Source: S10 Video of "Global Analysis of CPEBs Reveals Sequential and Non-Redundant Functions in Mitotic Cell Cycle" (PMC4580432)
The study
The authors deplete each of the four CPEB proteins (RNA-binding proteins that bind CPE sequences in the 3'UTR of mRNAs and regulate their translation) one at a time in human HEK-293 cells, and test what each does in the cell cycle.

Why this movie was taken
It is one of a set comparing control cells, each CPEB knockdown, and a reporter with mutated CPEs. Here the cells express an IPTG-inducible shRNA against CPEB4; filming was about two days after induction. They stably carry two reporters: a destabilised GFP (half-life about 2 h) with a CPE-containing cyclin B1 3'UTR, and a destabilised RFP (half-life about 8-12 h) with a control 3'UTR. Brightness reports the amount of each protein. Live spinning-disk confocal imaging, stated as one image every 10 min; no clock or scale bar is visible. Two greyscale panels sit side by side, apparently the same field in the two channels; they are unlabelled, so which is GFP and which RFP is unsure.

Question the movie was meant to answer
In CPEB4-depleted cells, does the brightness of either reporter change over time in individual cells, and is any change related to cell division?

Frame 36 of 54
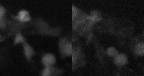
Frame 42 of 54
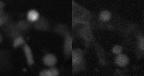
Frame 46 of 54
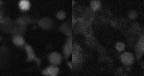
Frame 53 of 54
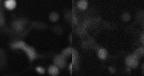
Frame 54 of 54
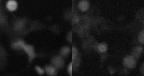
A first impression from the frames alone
The left-channel fall in a round cell is too fast for RFP decay, which suggests left is GFP and its synthesis has roughly halved. The notes record this cell losing about a quarter of its left-channel signal in 100 min and about a third by the end, while its size and right-channel level hold. With the stated half-lives, RFP with no synthesis at all would lose only about 9-13% in 100 min, while unsupplied GFP would lose about 44%. The fall therefore points to the left channel being GFP, the identity the background leaves open. Both GFP values fit synthesis dropping to about 40-50% of its earlier rate. An equal drop in RFP synthesis would cost only about 10% over the same time and could pass as unchanged. General repression of translation in a mitotic-like round cell would then explain the divergence without any CPE-specific effect. This rests on one dim cell, and focus or overlap with the neighbouring band could contribute.

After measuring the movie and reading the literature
Short-lived GFP fades in a long-rounded cell
In one cell that stayed round for over three hours in a CPEB4-depleted culture, a short-lived green reporter faded by about a third while a longer-lived red one held steady; a second cell in another movie did much the same, but at least one other long-rounded cell did not, so this is not a rule for round cells.

What is missing comes first. No mutated-CPE or unclipped control cell stays round long enough, there is no synthesis block and no DNA marker, so cause and mitotic state are untested. And only 1 of 3 round cells measured in this movie clearly fades; with S8 the count is 2 of 4.

The fading cell itself is real. From frame 34 to 54 its left signal drops 32%, at 0.133 per hour, while its right signal drops 3% with an interval including zero. Its profile keeps its width on the side clear of neighbours, injected fading discs are recovered within about 20%, and two daughters in the same field keep their left signal. Bleaching, focus and overlap are poor explanations.

Left is GFP. Fig 3A shows GFP and uses the left panel, with time labels matching frames 28, 30 and 54 at 10 min each. The reader's decay argument reached the same answer: RFP with no synthesis would lose 18-25%, not 32%.

'Synthesis roughly halved' is only partly supported. A step model gives about half the maintenance rate but fits worse than a gradual fall, and the earlier rate is unreadable because the cell was flat and overlapped. The safe statement is that this cell's GFP supply ran below maintenance, unless GFP degradation sped up. The reader's claim that an equal RFP drop could pass unseen is mildly disfavoured: it predicts 9-13% loss against a measured -2 to 8%, though red-protein maturation was not modelled.

Against a rule for round cells, the top bright cell, round about 24 frames, keeps its noisy, edge-cut GFP signal, and the top-right cell falls alike in both channels. The lower daughter's dim RFP also falls.

In S8, without CPEB2, one rounded cell first gains GFP, then loses 40% over frames 41-58 while RFP loses 11%, and divides near frame 60; its neighbour is nearly level. So the fall is not limited to the CPEB4 movie, and relaxation after a rise is a strong rival. S6 and S9 are clipped; S11 shows a short left/right drop despite mutated CPEs, with shape change.

The source reports bursts, present or absent, and sustained translation without CPEB4. The passages read do not describe this fall; supplementary Figs I and J could not be displayed. Partial mitotic repression is established, about 35% in PMC4548207. The likeliest reading is ordinary: a short-lived protein reveals reduced supply before a long-lived one does. What is new is two single cells.

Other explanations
First four are causes of low GFP supply (together 85%).
1. General repression in a long mitosis, 30%. For: about 35% global repression is known; RFP in S8 also drifts down, -0.049±0.007/h. Against: halved RFP synthesis predicts 9-13% loss in 200 min, measured 3% (-2 to 8%); mild, because red maturation was not modelled. Also the top bright round cell does not fade.
2. Relaxation after an earlier rise, no mitotic repression needed, 25%. For: the S8 cell rises (+0.124/h, frames 25-41) then falls; gradual curve. Against: target history unreadable.
3. CPE-specific end of GFP synthesis, 15%. For: flat RFP. Against: a similar fall without CPEB2; in S11 (mutated CPE) left/right also drops 0.68 to 0.53 over frames 16-20, though this is brief and the cell changes shape.
4. Reporter mRNA loss while transcription is off, 15%. For: gradual curve. Against: mRNAs are globally stabilised in mitosis.
5. Faster GFP degradation with unchanged synthesis, 5%. Untested; steady-state data cannot exclude it.
6. Focus, overlap or bleaching, 5%. Against: profiles, steady right channel, daughters.
7. Dying or detached cell, 5%. Right level holds and no break-up is seen; not excluded.

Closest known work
PMC4548207 (passages opened), nearest: about 35% lower translation in mitosis, and a live GFP/mCherry translation reporter over 4 h in taxol arrest. Same idea; different cells and reporter, no CPEB depletion. What is left as new: two single cells, one per knockdown, in which short-lived GFP falls while RFP is steady or falls less.
PMC4580432 (source, opened): same cells and reporters; reports burst or no burst.
PMC2946930 (passages): mitotic arrest needs new cyclin B1; endogenous protein and drug arrest.
PMC13187299 (passages): mRNAs stabilised, translation partly attenuated in long mitosis.
PMC5089860 (passages): CPEB4 regulation in M phase; no such decay seen in those passages.
PMC7599166 (search abstract only): CDK11/p58 represses mitotic translation.

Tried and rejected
Bleaching, focus and overlap: unlikely. A wrong time base: Fig 3A labels fit 10 min/frame. A single synthesis step at frame 34: fits worse than gradual loss. Half-maximum area in the main movie: merged with neighbours, unused. Small-cell tracks: jumped to other cells in both attempts, unused. S6 and S9 round cells: GFP clipped. S11: first run failed on an array size, rerun gave L/R 0.51-0.68 over 8 frames with no sustained round phase. Whole-panel means fall in both channels, more in the right over the whole movie (20.8 to 12.7; left 17.9 to 15.1), so they are not a bleaching test because cells leave the field.

